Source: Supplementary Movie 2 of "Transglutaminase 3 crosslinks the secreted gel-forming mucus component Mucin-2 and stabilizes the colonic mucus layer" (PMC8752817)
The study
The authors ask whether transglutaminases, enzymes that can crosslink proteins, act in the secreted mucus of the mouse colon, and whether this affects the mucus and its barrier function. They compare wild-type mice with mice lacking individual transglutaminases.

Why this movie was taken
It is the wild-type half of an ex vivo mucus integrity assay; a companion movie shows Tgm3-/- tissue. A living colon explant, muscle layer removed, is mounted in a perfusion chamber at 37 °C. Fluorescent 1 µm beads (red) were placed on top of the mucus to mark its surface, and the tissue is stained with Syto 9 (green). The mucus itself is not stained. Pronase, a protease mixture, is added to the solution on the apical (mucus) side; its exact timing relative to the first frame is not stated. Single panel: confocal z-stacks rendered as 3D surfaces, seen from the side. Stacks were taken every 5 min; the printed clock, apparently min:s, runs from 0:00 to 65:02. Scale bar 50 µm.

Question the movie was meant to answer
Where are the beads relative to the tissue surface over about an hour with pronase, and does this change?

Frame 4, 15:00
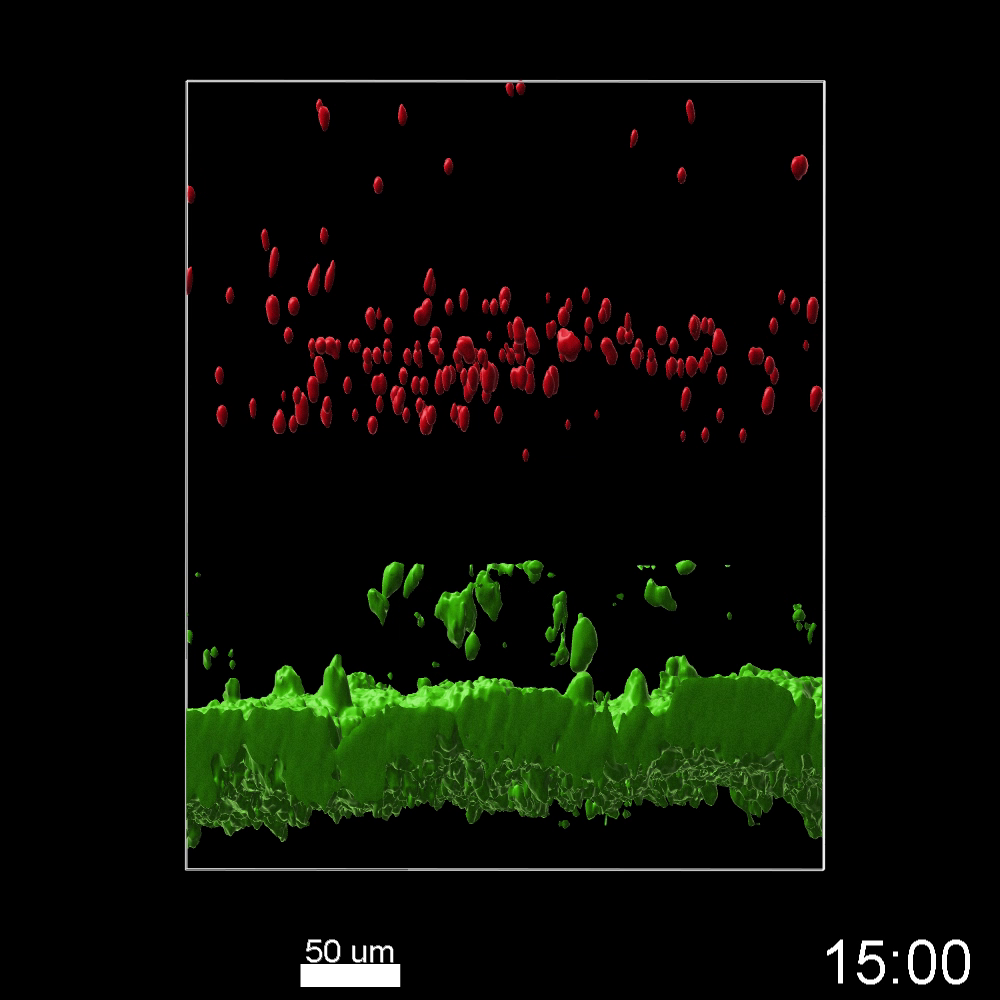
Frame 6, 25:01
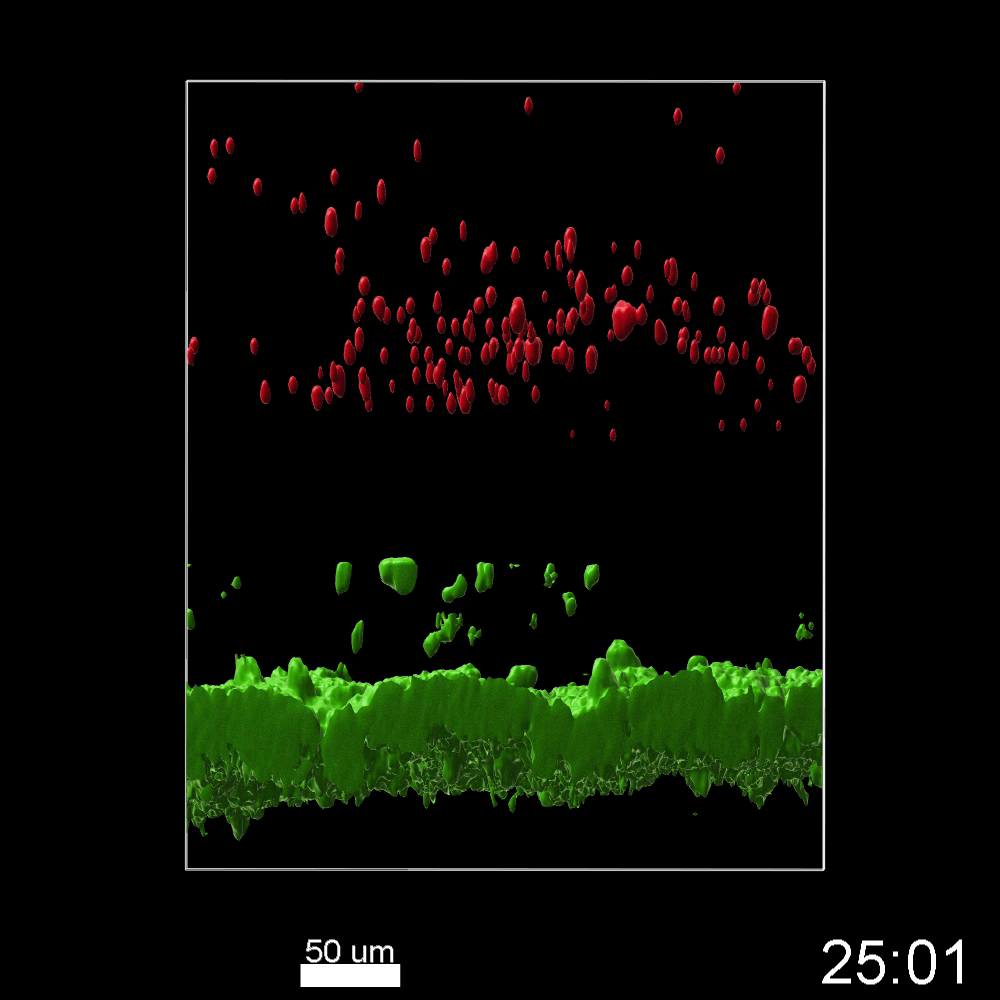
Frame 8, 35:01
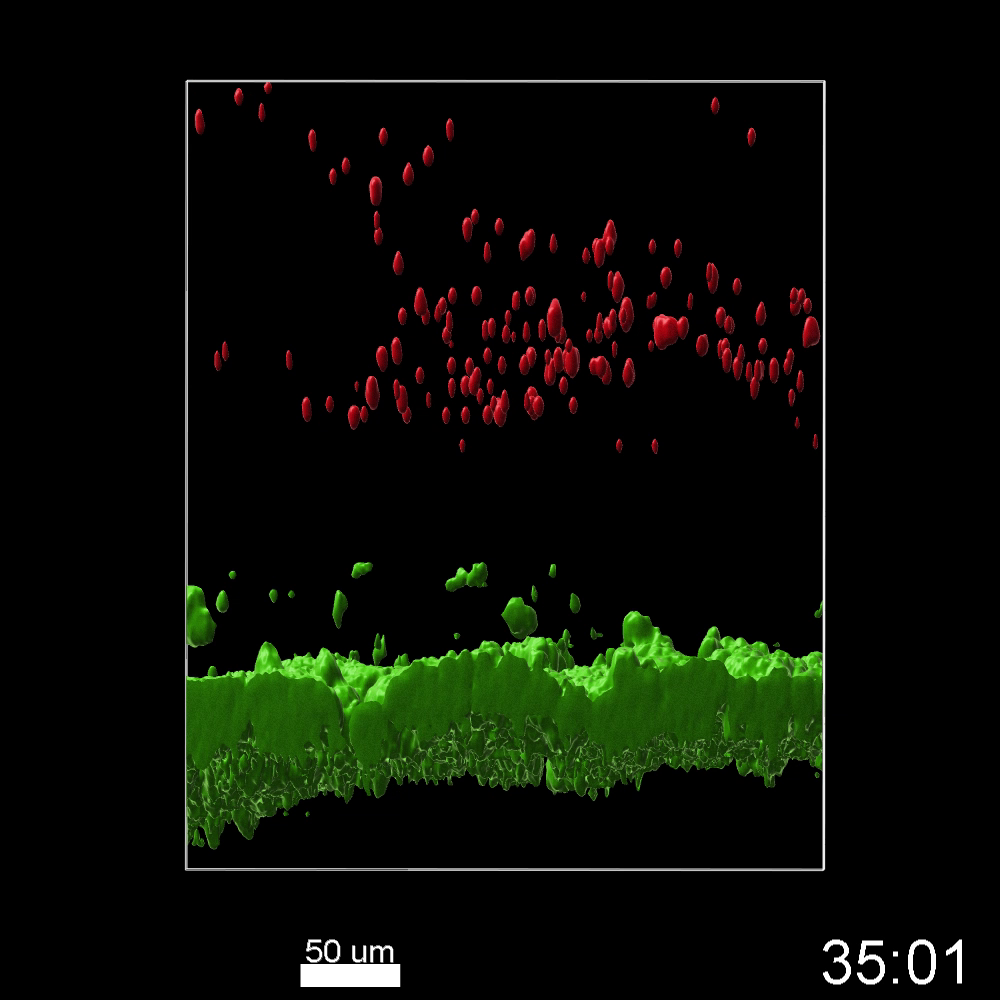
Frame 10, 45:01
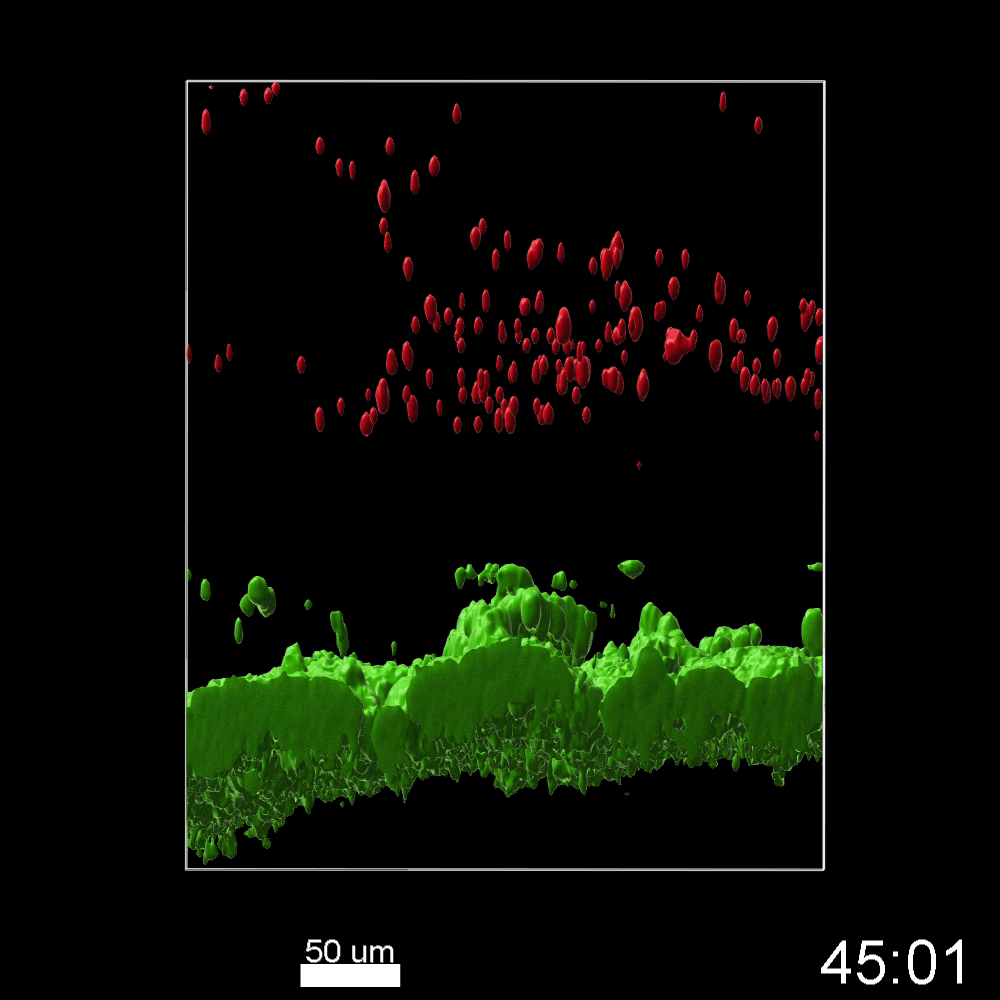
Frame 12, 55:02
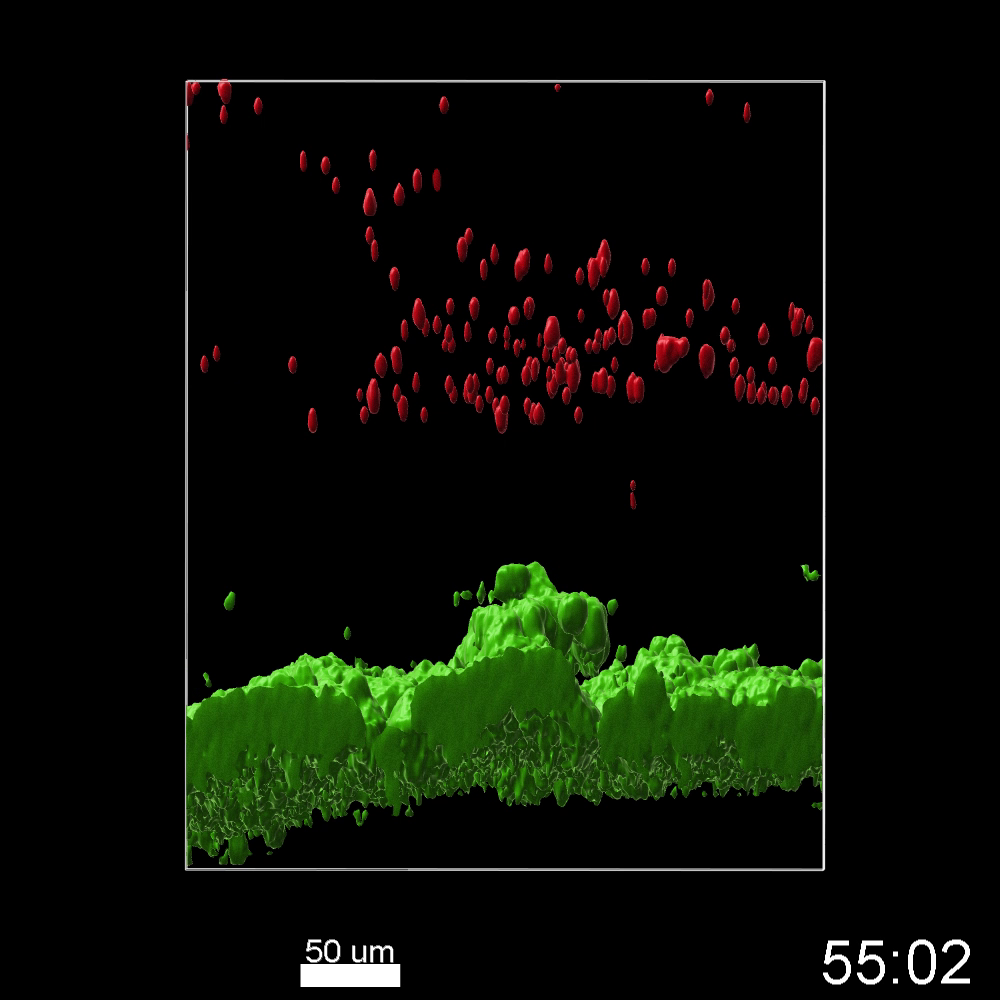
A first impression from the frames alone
Beads far above the band move with it, so a connected gel probably extends well above the presumed mucus surface. Seen: two high beads can be followed from about 15:00 to 65:02. They keep nearly the same lateral spacing, shift sideways about 45 µm with the band, then reverse with it. The notes read such high beads as loose or in fluid. They also rise about 25 and 40 µm while the band clump below ends near its 15:00 height, so the distance between them grows by about 25-35 µm. Inference: free beads in perfused fluid should not stay paired for 50 min. The beads probably sit in a dilute outer gel that keeps stretching or swelling while the band below settles. If so, the band marks a level inside layered mucus and not its top, and pronase may loosen the outermost gel without changing the measured gap.

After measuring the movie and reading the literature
High beads are held in place, not drifting
In one wild-type colon explant, beads up to about 100 µm above the main bead layer move sideways in step with it instead of wandering freely, so they are very likely held in loose outer mucus, a zone the paper's own figure already brackets at that height.

What cannot be tested should come first. Mucus is unstained here, the side view hides depth, and there is no movie without pronase. The nature of whatever holds the beads, its continuity, and any pronase effect are therefore inference.

The movement itself is real. The two named beads can be followed through all of frames 4-14, shifting sideways about 46 µm with the band and reversing with it. Their separation jitters by 1.0-1.5 µm per 5 min, where free micron-sized beads would give about 28 µm. They are not alone: 13 of 13 high tracks follow the band sideways, and 131 of 149 high bead-steps land where the band's shift predicts, against 15-36 when the prediction is deliberately misplaced. The tissue moves the opposite way in frames 4-6 and 10-14, though together with the beads in frames 7-10, so stage drift alone fails. Most high beads in the first two frames do look loose: 1 of 14 and 0 of 4 can be linked onward.

So in this one explant the high beads are held in something coupled to the band. Loose outer mucus is the natural candidate. A continuous gel and a set of strands or a raft fit about equally, since the space between is mostly empty of beads. In the knockout movie one clump keeps its height above the sinking layer for 15 min, but another high bead closes on it, so the repeat is weak.

The stretching claim must be narrowed. The gap from band to pair grows about 25 µm, and 6 of 6 high tracks present by frame 6 rise 15-42 µm relative to the band. But 6 of 7 that start later do not rise, vertical steps do not agree between tracks, the pair's own vertical spacing shrinks from 19 to 4 µm, and the band partly relaxes. This is a phase of uneven expansion, mainly at 20-35 min, not steady swelling of one layer. Tilt in depth could add to it; the tissue shows no matching tilt in the main phase but may later.

That the band is not the top of the mucus is already in Fig. 3h, whose outer-mucus bracket runs from the band to the high beads, though the text says beads stay on top. The nearest paper opened, PMC4498832, shows explant mucus growing to about 200 µm and a bead-impenetrable thickness of 115 µm. Fig. 2e-h and Supplementary Fig. S4 add the chamber, stained mucus and growth rate.

What remains new is modest: bead tracks that show mechanical coupling across the outer zone in one of one wild-type movie.

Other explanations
1. Free beads in fluid: rejected for frames 4-14 (about 3%) by jitter and by rise instead of sinking. Still likely for most high beads of frames 1-2 (1 of 14 and 0 of 4 linked).
2. Stage or chamber drift: rejected as sole cause (about 3-5%): tissue and beads move oppositely in frames 4-6 and 10-14, but they do move together in frames 7-10.
3. Detached raft or strands of mucus or debris: open, about 30-35%. Beads are still held, but there is no continuous gel.
4. Rise as projection of a sheet tilting in depth: about 30% for part of the rise. Against: the bright tissue strip beyond the cut face does not widen in frames 5-8, and tissue slope changes opposite in sign to bead tilt. For: the strip reaches 9-12 px in some of frames 11-14, so late tilt is possible.
5. Chance replacement: rejected.
6. Motion during the z-scan: should be a few percent per stack and not accumulate (inference).
7. Pronase loosens the outer gel: cannot tell.

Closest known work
Nearest opened: PMC4498832: WT colon explants, same kind of assay. Bead-impenetrable thickness 115 µm at 30 min; total mucus by micropipette 65 µm rising to 202 µm at 60 min. Same: growing mucus and a separate bead-impenetrable thickness. Left as new: motion of single beads showing that high beads are coupled to the band.
PMC8752817 (opened, source): same movie, outer mucus bracketed around all beads; no tracking.
PMC11045866 (opened): unattached outer mucus flushed off, beads sediment 10 min, excess washed; positions from isosurfaces. Static.
PMC3398881 (opened): inner mucus expands and converts to looser outer mucus; labelled mucin, no bead tracks.
PMC6851300 (opened): CLCA1 cleavage of MUC2 and unfolding; no bead tracks.
PMC6085540, PMC4073982, PMC3740207: tried, not in the open collection; one could contain a nearer match.

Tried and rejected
Free diffusion, stage drift and chance replacement as explanations for frames 4-14. Uniform or steady swelling: rejected, since the pair's vertical spacing shrinks, the topmost bead rises less than those below, and 6 of 7 late-starting high tracks do not rise. One homogeneous strain: rejected, early sideways residuals reach 8 µm when band motion is extrapolated. The count 124 of 125 linked steps within 5 µm of the band is not used as evidence, because the linking already favours it; the 131 of 149 count against displaced controls is used instead. Linking is incomplete in frames 5-7 (13 of 30 high beads). Early tissue-to-bead gap (109 to 161 µm) was not used because shed cells and the green ceiling disturb it.

